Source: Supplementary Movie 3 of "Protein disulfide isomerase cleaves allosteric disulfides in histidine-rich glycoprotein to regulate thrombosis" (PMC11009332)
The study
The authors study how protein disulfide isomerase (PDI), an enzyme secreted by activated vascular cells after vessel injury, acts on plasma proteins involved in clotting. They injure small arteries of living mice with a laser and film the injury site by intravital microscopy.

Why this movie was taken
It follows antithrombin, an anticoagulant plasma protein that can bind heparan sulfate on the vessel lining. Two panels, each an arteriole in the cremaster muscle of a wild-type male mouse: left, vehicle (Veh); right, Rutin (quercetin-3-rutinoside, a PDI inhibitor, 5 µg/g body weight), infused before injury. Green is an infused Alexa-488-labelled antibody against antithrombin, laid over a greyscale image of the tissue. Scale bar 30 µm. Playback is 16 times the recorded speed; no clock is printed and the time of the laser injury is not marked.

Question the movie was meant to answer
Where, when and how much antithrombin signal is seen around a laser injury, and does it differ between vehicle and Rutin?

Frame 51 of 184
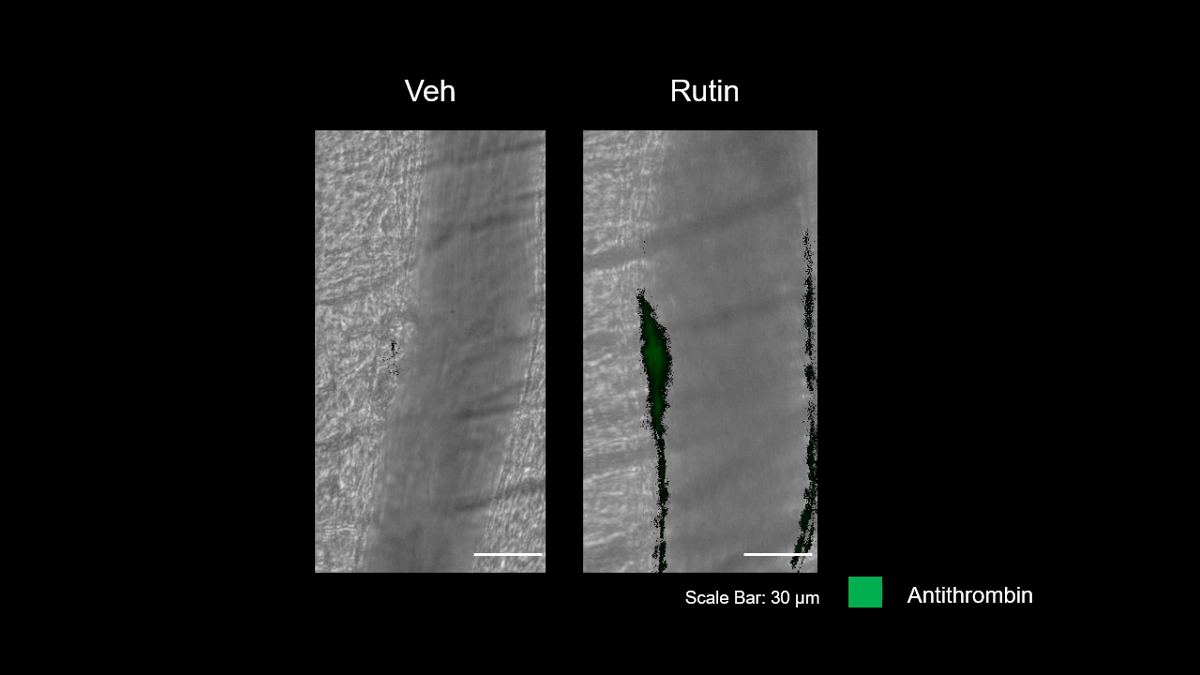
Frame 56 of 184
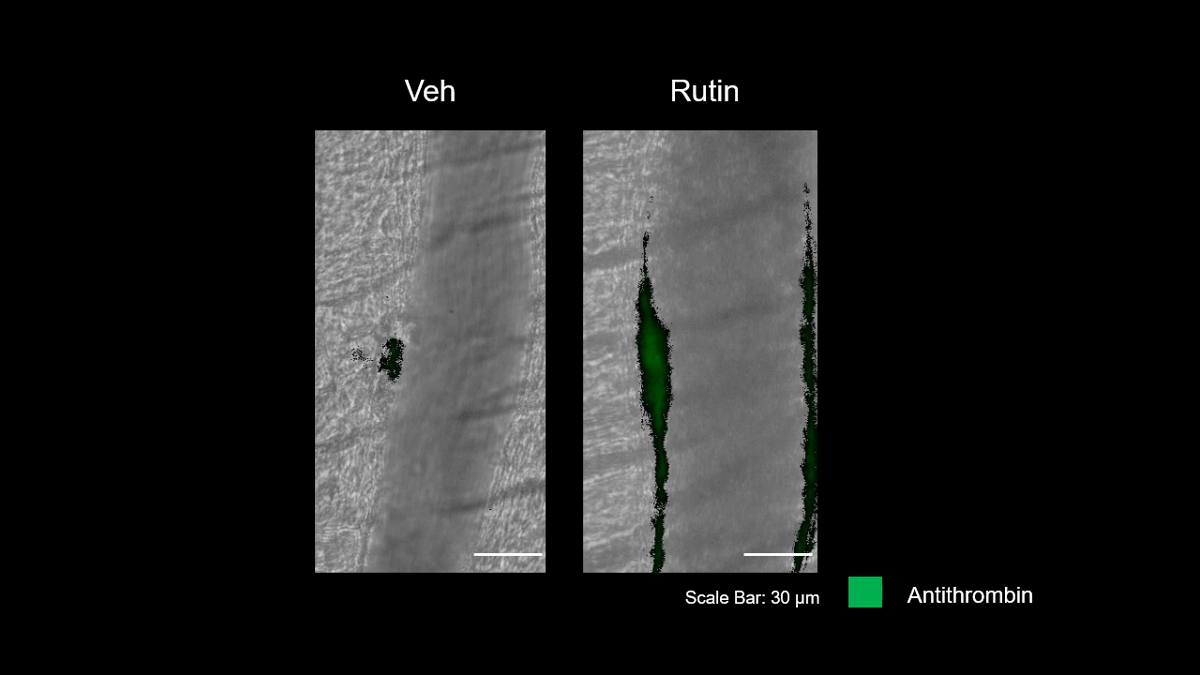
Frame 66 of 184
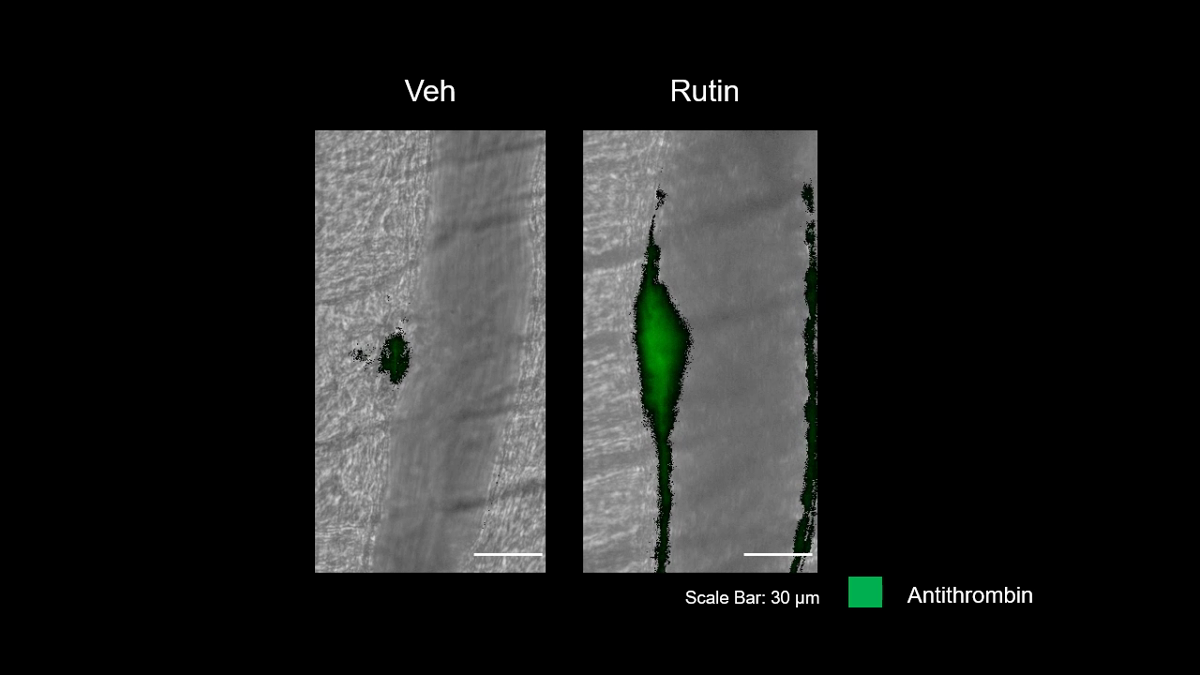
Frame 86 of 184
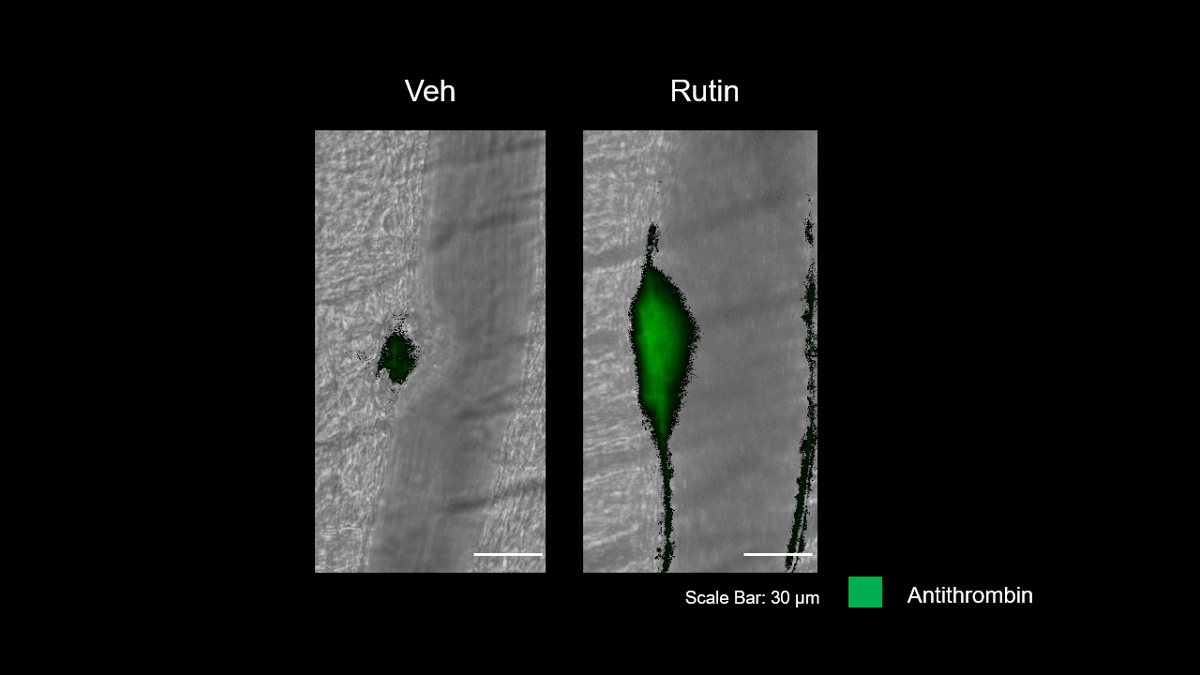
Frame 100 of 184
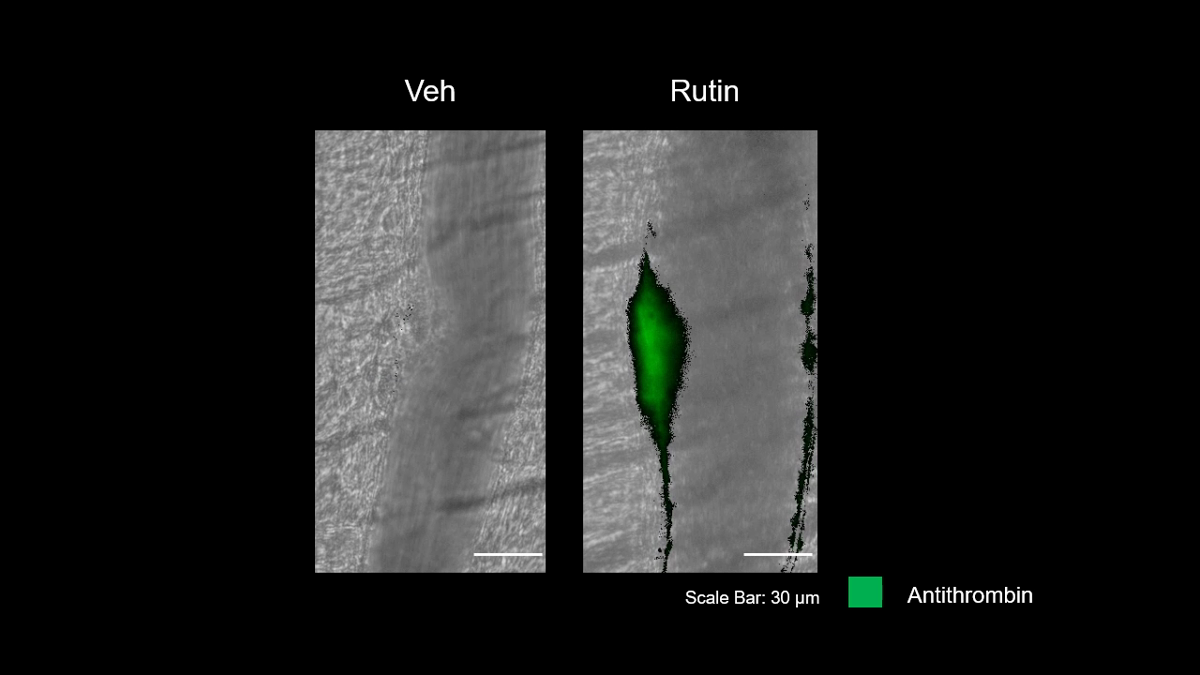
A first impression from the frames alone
The wound holds a far larger and longer-lasting antithrombin deposit with Rutin than with vehicle. Seen: both wounds become positive near frame 51. The Rutin deposit grows to about 30 µm wide by 86 and stays bright to the end. The vehicle patch stays about 20-25 µm long, loses half its area after about 89 and recovers only late. Known: antithrombin binds heparan sulfate, and Rutin inhibits PDI. Inference: injury-released PDI normally limits antithrombin retention, perhaps by helping a competitor such as HRG occupy heparan sulfate. Limits: one vessel per arm, unmatched injuries, and wall signal that already differed before injury.

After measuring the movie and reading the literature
Rutin wound holds more antithrombin, as paper reports
In the one vessel filmed per treatment, a laser wound gathered a bigger, brighter and steadier antithrombin deposit with the PDI inhibitor Rutin than without it, which is the paper's own published result, but the movie makes the untreated deposit look smaller than the paper's figure does.

The observation is correct for the single vessel filmed per arm. Both wounds turn positive near frame 51. The Rutin deposit expands quickly and stays, about 1530 µm² at frames 60-89 and 1655 µm² at 175-182. The vehicle patch is 225 µm² early, 119 in mid-movie and 279 at the end, halving between frames 89 and 93. The blank vehicle overlay at frame 100 is a one-frame dropout.

It is the source paper's own result. The text says Rutin preserved the antithrombin signal and that PDI lets HRG bind endothelium and displace antithrombin. Fig. 5h-j shows this experiment, with 39 vehicle and 38 Rutin thrombi and P = 0.0001. The reader's mechanism is the one drawn in Fig. 9. No new biology remains in the claim.

What is not tested must come first for the mechanism. I found no antithrombin imaging in Hrg-/- mice, with heparinase in vivo, without PDI, or with an isotype control for this antibody, and none can be run from the movie. What supports it is indirect. On cultured endothelium with zinc, active PDI raised HRG and lowered antithrombin binding, n = 6 each, and without zinc neither changed. HRG falls with Rutin in 1 of 1 movie pair. Against a simple reading, Rutin also blocks platelets and fibrin, and reviewers raised reduced platelet zinc for the HRG half. The Fig. 5g carotid image shows browner clot with vehicle.

The movie also overstates the size difference. Fig. 5h shows what appears to be the same vehicle vessel with a clearly larger patch and wall signal, almost absent in the movie. A higher display cut-off is the likely reason, judged by eye. The sixfold area and sixteenfold green ratios are therefore not amounts; the plotted median curves differ about threefold. The lack of vehicle wall signal before injury is probably partly display too. The Rutin field shifts at frames 47-48, weakening its baseline.

I first thought the vehicle drop marked shedding of the visible thrombus. A band-by-band test narrowed this: the pale edge follows the patch in the band through it (rho 0.78), but not in the three bands above (0.11-0.32), where paleness is level or rising. Local reshaping, focus and real antithrombin loss all remain possible.

The 2017 study with the same model and inhibitor followed vitronectin, which falls.

Verdict: real, already reported and quantified, mechanism partly supported, low interest.

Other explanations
1. Display scaling exaggerates the size difference. About 85% as a contributor, about 5% as the whole effect. For: Fig. 5h against the movie. Against: Rutin is still brighter in Fig. 5h, and the plotted groups differ. Untested: raw intensities; the cut-offs are not stated in what I read.
2. Rutin blocks the platelet and fibrin thrombus, changing antibody access, zinc and platelet-protein release, or washout, without HRG. About 30% as the main cause. For: reviewers raised reduced platelet zinc for the HRG half, and the authors agree that Rutin blocks platelets and fibrin. Against: purified PDI shifts binding on cultured cells. Untested: platelets and antithrombin in the same vessel.
3. Unmatched vessels or injuries, leak, or trapped antibody. About 20% for this one pair, about 5% for the group. For: n = 1 per arm; Rutin field shift at frames 47-48; irrelevant IgG gives non-zero signal in the HRG experiment. Against: 77 thrombi in Fig. 5j.
4. Cause of the vehicle halving at frames 89-93: local loss or reshaping of thrombus about 45%, focus or movement near the display cut-off about 35%, true antithrombin displacement about 20%. Only 1 of 4 image bands through the bulge follows the patch, so whole-thrombus shedding is not supported. Smooth bleaching is unlikely: abrupt, and it recovers.

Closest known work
Nearest: PMC11009332 (source; opened): same experiment, vessels, conclusion and mechanism, with group data. Left as new: no biology, only the display mismatch and a one-vessel lead.
PMC5321760 (opened): same laser model and Rutin (0.5 µg/g in the legend); vitronectin binding is blocked. Different protein, opposite direction.
PMC6148461 (opened): review of zinc and GAG neutralisation by HRG, kininogen, fibrinogen. Same competition idea; no PDI imaging.
PMC5965931 (opened): review of GAG neutralisation including HRG. No injury imaging.
PMC11096647 (opened): PDI with the thrombin-antithrombin complex in vitro. Different mechanism.

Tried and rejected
My draft linked the vehicle drop to shedding of the whole visible bulge at 75%; the band-by-band test came out against it, and the bulge is still visible at frame 100, so I withdrew it. Early area measures included rows outside the panels, redone in a check. Row-width in a check is contaminated by an edge row and unused. A check's shift estimates missed the Rutin jump and include an implausible value. Saturation rejected (peak 235). Figures are not in the sandbox, so movie and figure were compared by eye, not registered. Six literature searches found no earlier in vivo antithrombin imaging with PDI inhibition, in openly licensed titles and abstracts only.

